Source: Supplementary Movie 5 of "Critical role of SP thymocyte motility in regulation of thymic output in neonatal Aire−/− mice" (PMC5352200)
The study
The authors ask how loss of Aire, a transcription factor of medullary thymic epithelial cells, affects the exit of T cells from the mouse thymus at different ages, and test the parts played by CCR7 ligands and S1P1.

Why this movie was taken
It belongs to the chemokine rescue assay. Sorted wild-type CD4 single-positive thymocytes were labelled with CFSE (green), incubated with CCL19 (a CCR7 ligand, 200 ng/ml) for 2 min, loaded onto a thymic slice from a 2-week-old Aire-/- mouse and left 3 h to enter. Blood vessels are labelled with Dylight594 lectin (red). Two-photon imaging in the medulla, 50-80 µm below the cut surface; stacks of 13-17 planes, 2.5 µm apart, every 20 s. Single panel, no printed clock. Scale bar 80 µm.

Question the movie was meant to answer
How do CCL19-treated CD4 thymocytes move within the medulla of the slice, and how fast and how far?

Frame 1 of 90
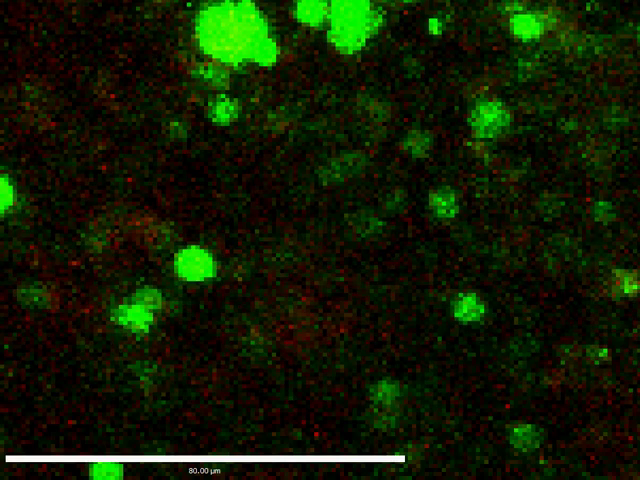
CD4 single-positive thymocytes, the late-stage T cells that have passed positive selection, are sitting within the medulla of a thymic slice. There, they normally crawl for days among medullary epithelial cells and dendritic cells, testing their receptors against self antigens before leaving through vessels near the corticomedullary border. CCR7 senses CCL19 and CCL21. In other work it promotes rapid motility of mature CD4 thymocytes [PMC10325719], and CCL21 rather than CCL19 is the ligand needed to draw thymocytes into the medulla [PMC12717634]. Aire helps medullary epithelium display tissue antigens and also supports its chemokine output. Here the thymocytes are wild type and the stroma is probably Aire-deficient, so the test is how far and fast cells travel after a brief CCL19 exposure given before they entered.

Three hours after loading, CFSE-labelled cells are scattered singly through the tissue, so entry has succeeded. Most are compact and roundish, about 5-8 µm across, as expected for small thymocytes; the fainter ones probably lie deeper, or carry less dye. The bright mass at one edge, some 16 µm wide, is too big for one thymocyte. It also gives more signal in the lectin channel than comparably bright thymocytes, so it may be a phagocyte holding labelled cells, although dye bleed-through or a clump remains possible. Lectin signal is otherwise weak, with no clear vessel, so cell position relative to exit routes can't be judged. Motility can't be read from one frame.

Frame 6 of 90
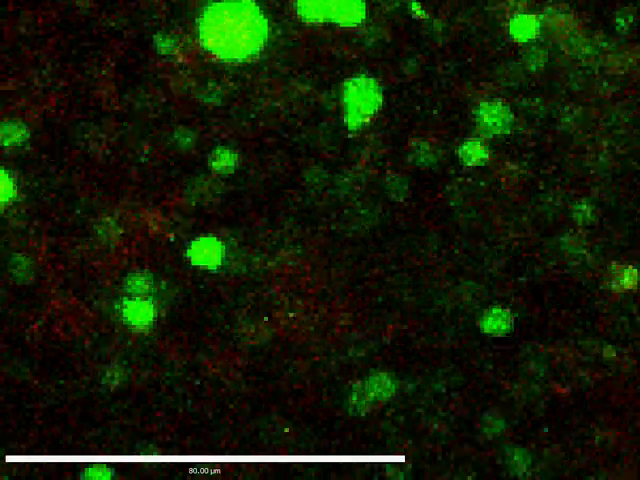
The CCL19-treated thymocytes are migrating within the medulla, but unevenly from cell to cell. The clearest mover separates from the bright cluster at the field edge and travels about 16 µm in 100 s, roughly 10 µm/min, in line with speeds reported for medullary thymocytes. It becomes pear-shaped with its narrow end pointing forward, probably an actin-driven protrusion squeezing between stromal cells.

Another thymocyte covers about 12 µm, mostly in the first 40 s, then stalls beside a nearly stationary labelled cell. That could be a pause on a shared stromal partner, but the stroma is unlabelled. Several other cells shift only 0-3 µm. Neighbours behaving so differently argues against slice drift.

The large body loses its side bulge, perhaps an overlapping cell moving off, and stays round at about 14 µm, which favours a phagocyte or large cell over a loose clump. Whether CCL19 drives this motility needs the untreated comparison.

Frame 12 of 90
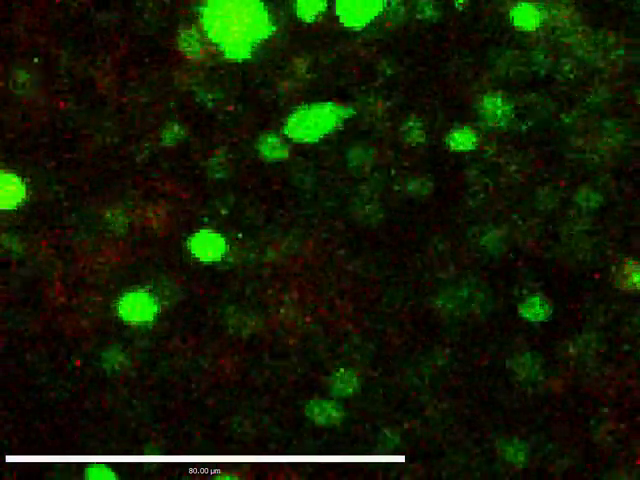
The motile thymocytes advance in a stop-and-go way, probably pausing to rebuild their actin front before committing to a new direction. The bright mover from the last note slows first: for about 100 s it nets only a few micrometres, extending a narrow end, rounding up, then extending again on a more sideways heading. It then travels about 8 µm in the final 20 s, with a tapered tail behind, probably a myosin-contracted uropod. Its net pace is only about 5 µm/min, so the earlier 10 µm/min was a fast phase.

That run brings it up against a dimmer thymocyte, which had crawled about 9 µm in the first minute and had already stalled there. Contact therefore didn't cause its stop; a stromal partner or obstacle might have.

A pair deeper in the field shifts about 6 µm together, perhaps along a shared path. The previously stalled thymocyte still lingers near its neighbour, and other bright cells barely move.

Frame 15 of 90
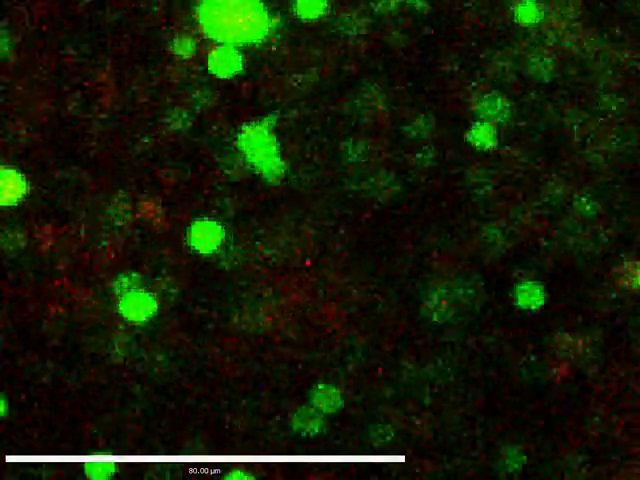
The brightest mover carries its run on past contact. It covers about 11 µm in 40 s (roughly 16 µm/min), then abruptly stalls for the last 20 s. Its tail is drawn in first, and it then becomes irregular and elongated, with a thin process at one end. The dimmer thymocyte is no longer separately visible and may form the fainter lobe at the other end. The two could be pressed together or merely overlapping in depth. The new process is probably a protrusion probing for another route.

Beside the large body, a thymocyte-sized cell separates, partly merges again, then separates once more. That supports the idea that its earlier bulges were overlapping thymocytes, but not necessarily ones it has engulfed.

The dim pair crawls another 4-5 µm in the same direction with its spacing kept, while bright neighbours shift under 2 µm. This suggests a shared local path or guidance cue rather than slice drift. The lingering thymocyte slides around its near-stationary neighbour, staying locally confined rather than immobile.

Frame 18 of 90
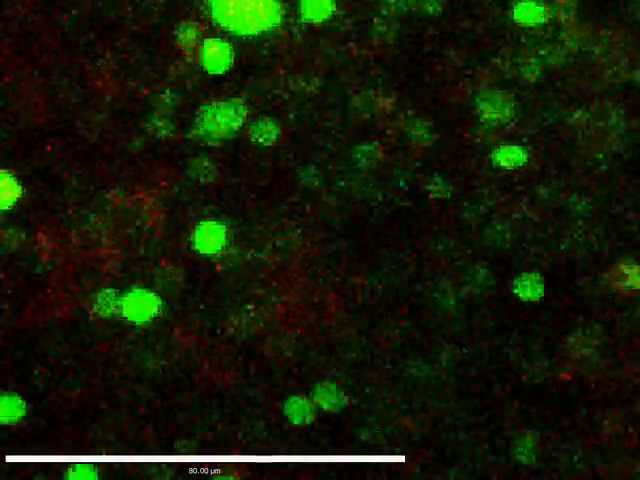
The brightest thymocyte slides off the dimmer one, which is distinguishable but still abutting at 20 s and clear of it by 40 s, so their contact was brief and shows no sign of stable adhesion. It nets about 9-10 µm in 60 s on a new heading, moving fastest at first, and its thin process is absorbed by 40 s, consistent with a reorganised actin front. It then looks dimmer and more diffuse, probably from crawling to another depth; in that case its in-plane speed underestimates the true speed.

Neighbours show different forms of searching. One thymocyte leaves its near-stationary partner, covering 7 µm in 40 s before pausing and elongating. Another circles its neighbour, shifting about 6 µm mostly in the last 20 s. The one beside the large body swings away and back for a net of only 2 µm, so displacement alone would miss its activity.

The dim pair no longer moves together: one advances about 3 µm while the other barely shifts, weakening the shared-path idea.

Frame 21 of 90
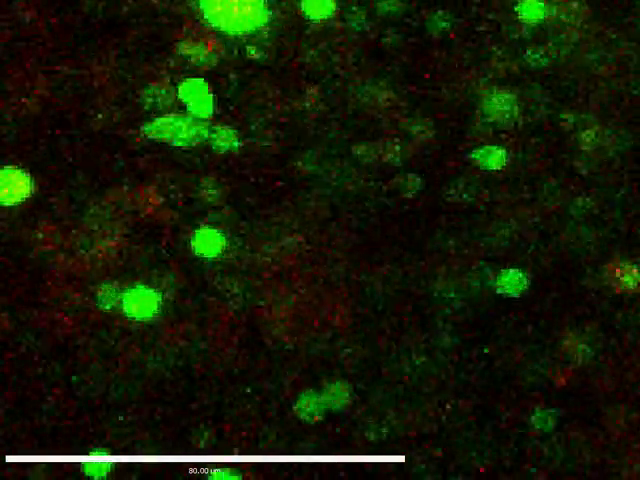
The thymocyte that had swung back and forth beside the large body now commits to leaving, netting about 9 µm in 60 s. It lengthens along its path for the first 20 s, then broadens sideways and turns, ending next to the dimmer mover below. This looks like an actin front being rebuilt in a new direction. Its exit while the large body stays put shows that it was lingering, not captured.

The dimmer mover also travels about 9 µm, with a right-hand neighbour following roughly 8 µm the same way. A faint cell joins from below and stops being separable, so the 13 µm elongated profile may be two overlapping cells rather than one stretched thymocyte. This local gathering could reflect a shared gap in the stroma or a stromal partner, but neither is labelled.

Elsewhere, one thymocyte reverses before netting 3–4 µm, and another makes its similar shift mostly in one 20 s step. The brightest round cells barely move, so confinement and active crawling still coexist.

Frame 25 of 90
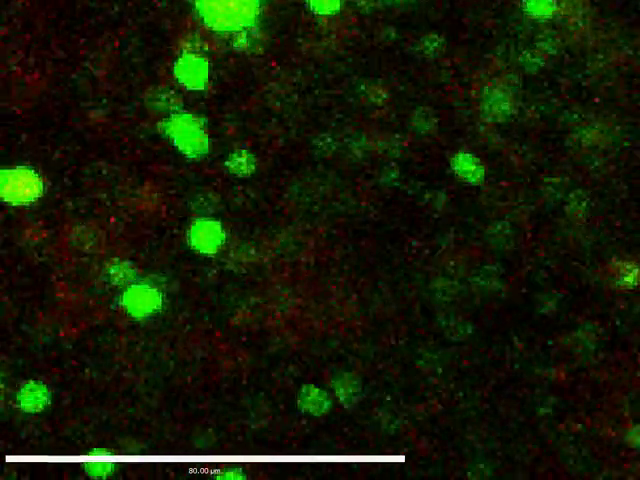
The local gathering near the large body breaks up within 80 s, so it was a transient meeting rather than a stable cluster. The thymocyte that had just left reverses in small steps, netting about 5 µm back toward the large body and becoming rounder. Its former follower also changes course, crawling about 6 µm away. Between them, the 13 µm elongated profile rounds up within 20 s, then sends out a narrow process and lengthens on a new axis. One thymocyte rebuilding its actin front could do this, but its size still allows two overlapping cells. It nets only about 2 µm despite all this reshaping.

Elsewhere, a thymocyte enters from the field edge, reaching about 10 µm/min while staying nearly round, so fast travel doesn't require obvious elongation. Another travels some 4–5 µm in 40 s, then stalls while reorienting. A third lurches about 4 µm and is lost in the last 20 s, probably by changing depth. The circling thymocyte remains beside its near-stationary neighbour.

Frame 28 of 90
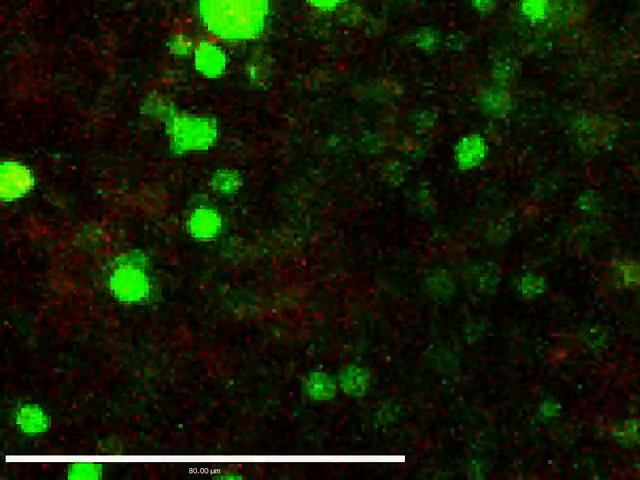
The thymocyte returning toward the large body completes a very short visit. It crawls about 6–7 µm in 20 s (roughly 20 µm/min) until it abuts the body, backs off nearly as far in the next 20 s, then pauses. The large body therefore neither captures it nor holds it at the contact.

The 13 µm elongated profile curves, then splays into a triangle with two points on one side, and within 20 s draws them in to a blunt edge. One thymocyte testing competing actin protrusions would explain this, though overlapping cells remain possible. It still nets under 2 µm, so its effort goes into probing rather than travel.

The circling thymocyte swings about 6 µm out and back around its partner, which itself creeps some 4 µm, so "near-stationary" no longer fits. A lower dim pair shifts 2–3 µm with constant spacing, perhaps through shared contact or local tissue movement. Elsewhere, a dim thymocyte appears and lingers, probably having crawled up or down into view.

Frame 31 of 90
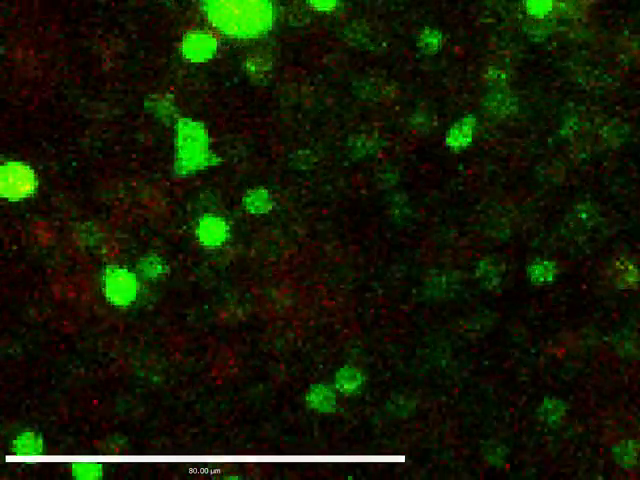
The thymocytes keep combining short local searches with occasional committed steps. The one that had backed away from the large body slides sideways, then moves up against it again by 40 s and stays there for the last 20 s. The previous visit was therefore not its last, and repeated touching suggests a local attraction or confining stroma rather than firm adhesion.

The 13 µm profile rounds up within 40 s, then spreads into a triangle with a side spur, netting about 3 µm. This repeated cycle fits one cell withdrawing and rebuilding actin protrusions, with overlapping cells still possible.

Below it, a dimmer thymocyte leaves its bright neighbour, covering about 7 µm and speeding up from 5 to 9 µm/min. Another slides round a bright cell and becomes distinct from it. Near the lower edge, a thymocyte steps about 4 µm in 20 s, then nearly stalls.

In the lower dim pair, one cell drops about 2 µm while its partner shifts sideways, so the pair pivots. That weakens the earlier tissue-movement explanation.

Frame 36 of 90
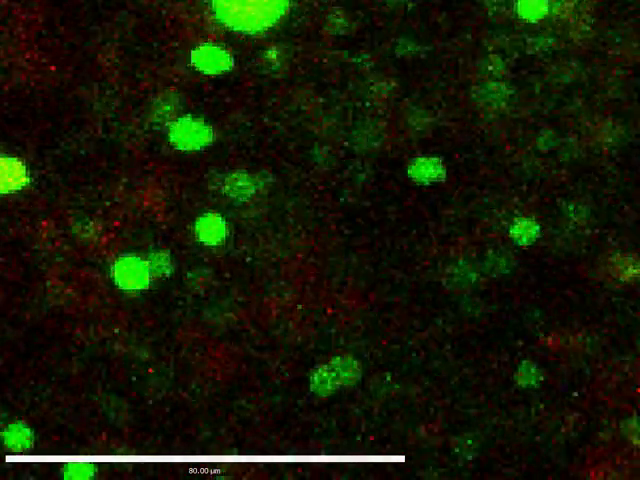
Individual thymocytes switch between anchored searching and directed crawling, each on its own schedule. The clearest mover curves steadily across the medulla, netting about 10 µm in 100 s and quickening from roughly 6-7 to 9-10 µm/min. It keeps moving as it alternates between compact and elongated, probably by steering its actin front gradually rather than stopping to rebuild it.

The cell beside the large body stays against it or within about 1-2 µm for some 80 s, then drops 3 µm and separates, so this contact lasts longer but is still reversible. The irregular 13 µm profile becomes a smooth oval within 20 s, puts out one brief process, then rounds and widens, netting only 3 µm. This lasting compactness favours one thymocyte.

The circling cell swings away from its partner and back. The lower dim pair presses closer, perhaps overlapping in depth. A dimmer thymocyte pauses for 60 s, then crawls about 5 µm back toward its bright neighbour, spreading sideways at the end. The neighbour stays almost fixed, so slice drift isn't carrying the crawler.

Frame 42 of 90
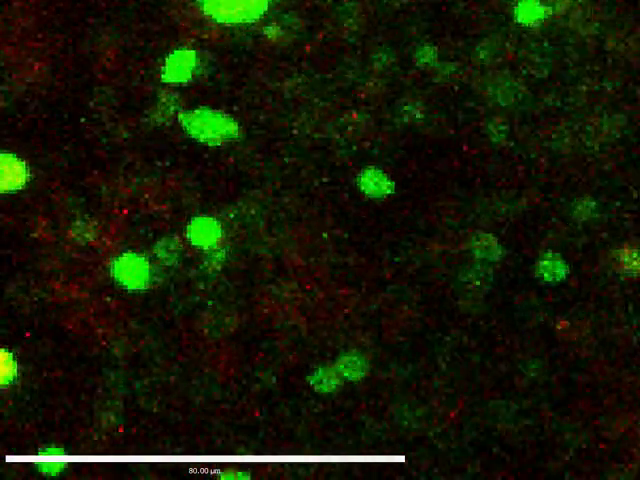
The thymocytes keep exploring in three dimensions, often slipping past neighbours without stopping. A dim cell crawls up to the nearly fixed bright thymocyte within 40 s and merges with its outline, and a dim cell then appears on the far side. One cell passing above or below would explain this, at roughly 7 µm/min, but a second cell rising from depth could too.

The central mover zigzags at 3 µm per 20 s, lengthening on changing axes as it probably redirects its actin front, then takes a faster 5 µm step. Another thymocyte covers about 8 µm in 40 s, dimming midway as if it dipped in depth, then stalls for 80 s.

The cell beside the large body first drops about 4 µm further from it, then runs some 6 µm beneath it, stretches, and doubles back past its starting point, netting 7 µm. This wide swing fits a polarity reversal. Its compact neighbour re-extends to 12 µm as it starts moving. A gap opens between the circling cell and its partner, and the lower dim pair resolves into two cells again, so their closeness was reversible.

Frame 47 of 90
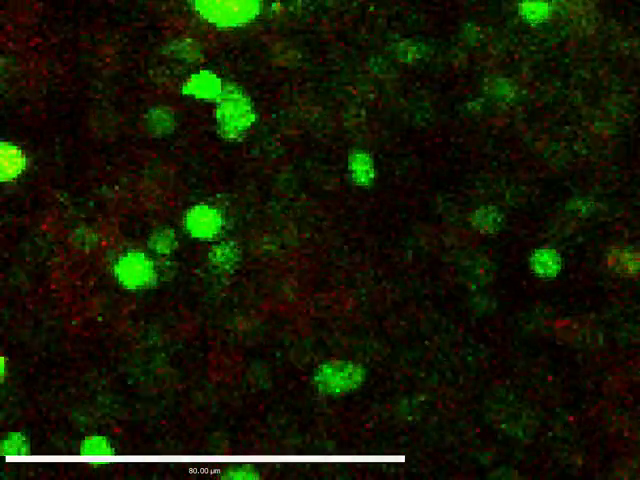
Two thymocytes near the large body converge: each nets about 6 µm in 100 s, and they touch or overlap in depth only at the end. The 13 µm profile first sends a narrow process sideways, withdraws it and rounds by 40 s, then sprouts corners and tapers toward its neighbour. This again looks like one cell replacing its actin front, although its dimmer final tip could be another cell beneath.

The central thymocyte steps about 3 µm, then stays nearly in place for 60 s while its long axis swings, before moving off along the new axis: reorientation precedes travel.

Near the lower edge, a thymocyte covers about 9 µm, mostly in 40 s at 10–16 µm/min, then halts. Another enters from the field edge behind it, possibly along the same stromal gap.

The dim cell emerges fully from beneath the fixed bright one, which favours passage without adhesion. The lower dim pair fuses optically within 20 s and remains unresolved, so it is closer or more overlapped than before.

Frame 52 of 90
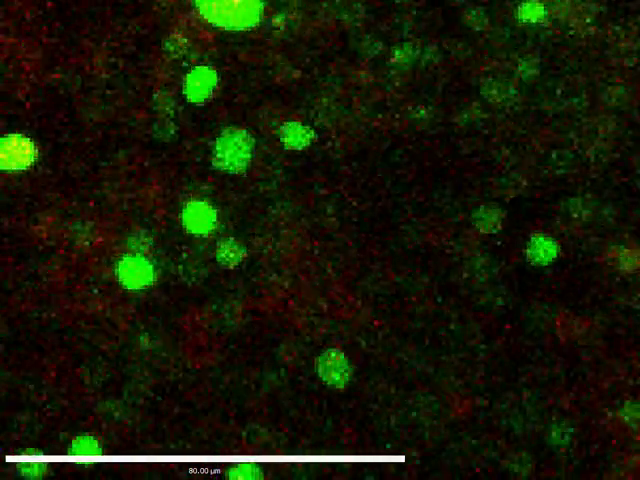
The thymocytes break off contact as readily as they make it. The dimmer of the two that converged near the large body stays pressed against or over its bright neighbour for 40 s, shifting only 2 µm out and back. It then elongates and leaps about 7 µm in 20 s (roughly 20 µm/min), and stalls again. So their meeting was brief, with no sign of firm adhesion. The bright partner nets under 1 µm while its long axis swings repeatedly, probably one cell redirecting its protrusions without gaining traction.

The central thymocyte makes its longest run so far, netting about 15 µm in 100 s. It accelerates to about 16 µm/min, then slows to 5 as it nears the cell that leapt away. They remain separate, so contact can't explain the slowing.

The lower dim pair splits into two lobes, then becomes a single 7–8 µm oval. One cell has probably slid over the other or left the imaged depth. A dim thymocyte swings about 4 µm around a fixed bright one.

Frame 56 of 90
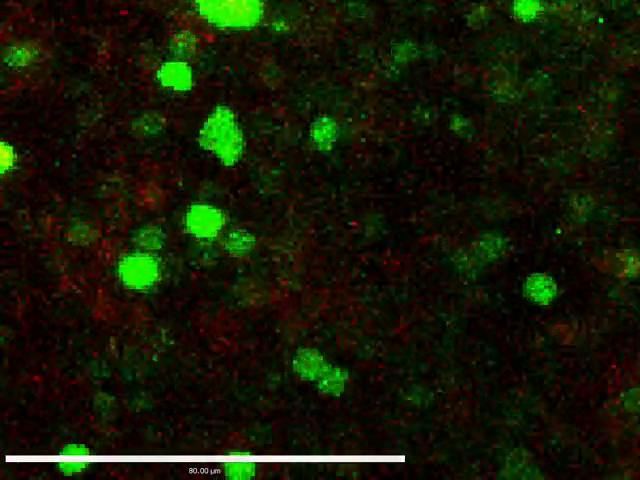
The thymocyte that leapt away last time now appears to reverse its polarity without touching a labelled cell. Within 20 s it stretches to about 14 µm behind a narrow process aimed away from the large body, then draws that in. A spike forms at its opposite end, broadens, and the cell body crawls back that way, netting about 4 µm. This fits a new actin front outcompeting the old one.

The central thymocyte never meets it, veering away and slowing from about 12 to 4 µm/min as its axis turns. The bright partner that had been probing in place finally gains ground, shuffling about 5 µm sideways.

The lower oval resolves into two lobes within 20 s and stays paired for the next 60 s, making departure of one cell unlikely; they were probably stacked in depth.

Elsewhere, a steady mover nets 8 µm at 5–10 µm/min while nearly round. A dimmer neighbour drops about 6 µm alongside, perhaps following the same local path, while other bright cells barely shift.

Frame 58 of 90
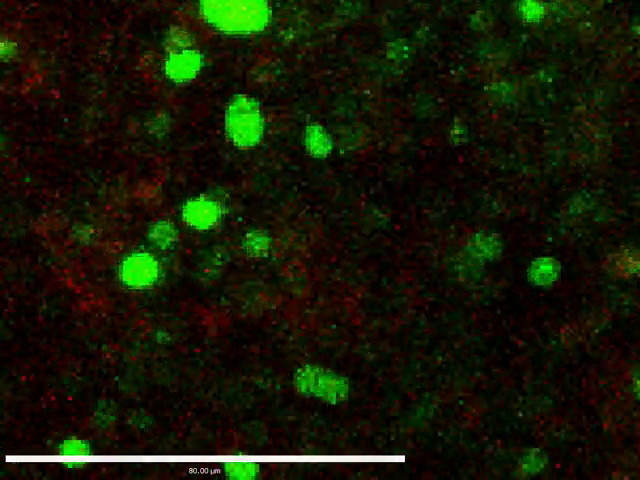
Short-range searching still dominates, now including a fast but wasted excursion. A small thymocyte to one side of the elongated profile darts about 5 µm in 20 s, then about 6 µm back in the next 20 s. It runs at 14-17 µm/min but nets only some 2-3 µm. It touches no labelled cell at the turn, so this probably reflects a polarity flip or an unseen stromal obstacle. The elongated profile instead persists on its sideways course, netting about 5 µm. It absorbs its side bulge in the first 20 s and becomes a smooth oval as it speeds up, consistent with one protrusion being withdrawn while another prevails.

The lower pair shifts about 2 µm together, then its lobes blend as its axis flattens; this could be closer contact or overlap in depth. The round mover continues at 6–7 µm/min. A dimmer thymocyte separates from a bright neighbour. One bright body leaves at the field edge; it carries far more lectin-channel signal than the thymocytes do, so it may be a phagocyte rather than a thymocyte. Meanwhile, another bright cell stays fixed, so this isn't slice drift.

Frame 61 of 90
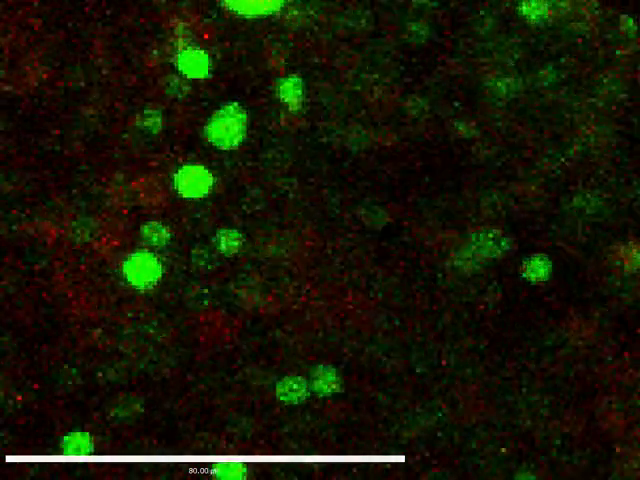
Fast bursts and reversals still alternate among the thymocytes. The small one beside the elongated profile, which had just made a wasted dash, creeps 1 µm, then steps about 4 µm, then jumps some 10 µm on a sharply new heading in the last 20 s (about 30 µm/min). That is the fastest step so far if it is the same cell; a swap in depth could mimic it.

The bright thymocyte below the profile first dips about 2 µm toward a dimmer crawler, then reverses and runs 6 µm away in 20 s. The crawler persists sideways at about 6 µm/min, so the near-contact didn't stop it. The profile turns from oval to triangle and back, shuttling sideways for a net 3 µm, as competing protrusions would produce.

The lower pair twice resolves into round bodies 6–7 µm apart, confirming two cells that shift and pivot together.

The large body, which I had treated as stationary, moves some 4–5 µm partly out of view while a fixed bright cell barely moves, so it may itself be motile.

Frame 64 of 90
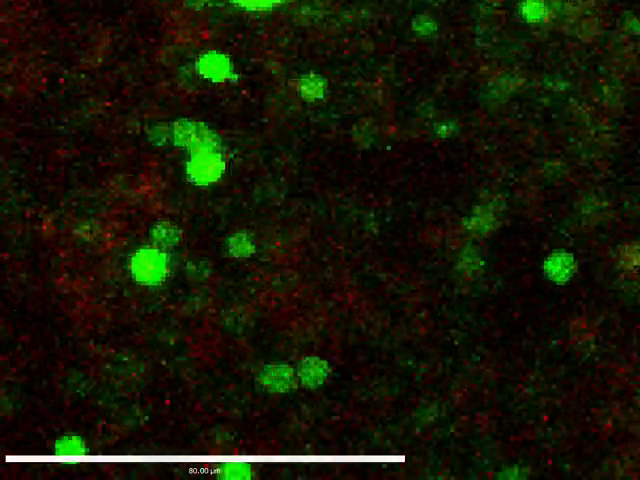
Searching near the large body becomes a brief convergence, as short runs bring thymocytes together without clear commitment. The elongated profile stretches to about 12 µm with a waist, then divides into a brighter and a dimmer lobe and nets some 6 µm sideways. It ends as a curved form against the bright cell that had moved up some 4 µm below it. A dim thymocyte closes about 4 µm on its other end only in the last 20 s. The waist and unequal lobes revive the two-cell explanation and weaken my earlier leaning toward one, though a single cell bending round unlabelled stroma is possible.

The fast small thymocyte runs a loop: about 6 µm out, 4 µm sideways and 6 µm back, a path near 17 µm for a net of 4 µm, so speed again outstrips displacement.

The thymocyte above the profile advances about 6 µm and sends out a spike, then slips back as the spike thins, a probable failed protrusion. A dim elongated profile resolves into two bodies within 20 s, while the lower pair shifts and pivots together.

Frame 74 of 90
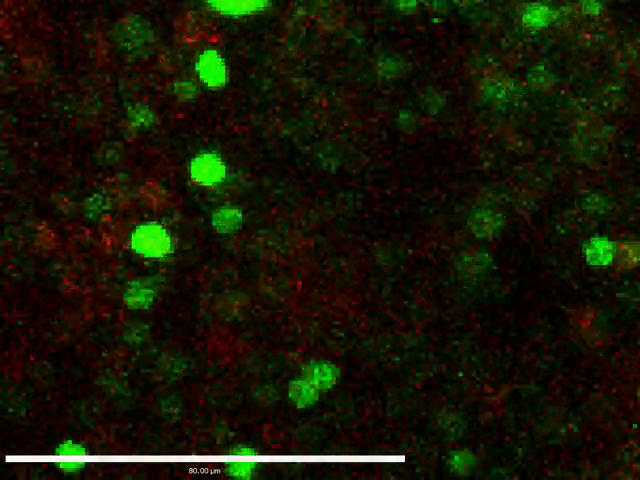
The thymocytes near the large body part again, so their convergence didn't produce stable adhesion. The bright cell at its lower end backs off about 6 µm in 40 s, returns, then stays nearly still for the last minute, travelling about 16 µm for a net under 1 µm. The curved profile straightens and shortens, then dims as it drifts upward, probably leaving the imaged depth. Above it, a thymocyte withdraws its spike, briefly grows a point on the opposite side and loses that too, probing without gaining ground.

The right-hand thymocyte shows the opposite: after stalling for 100 s it covers about 9 µm in 40 s (14 µm/min), then stops beside an object with both signals, perhaps an autofluorescent or lectin-binding phagocyte.

The bright lower-left cell, which I had called fixed, climbs about 5 µm over its dim neighbour. The lower pair swings from side by side to nearly vertical yet stays together, the most lasting association here, perhaps through adhesion or a shared stromal partner.

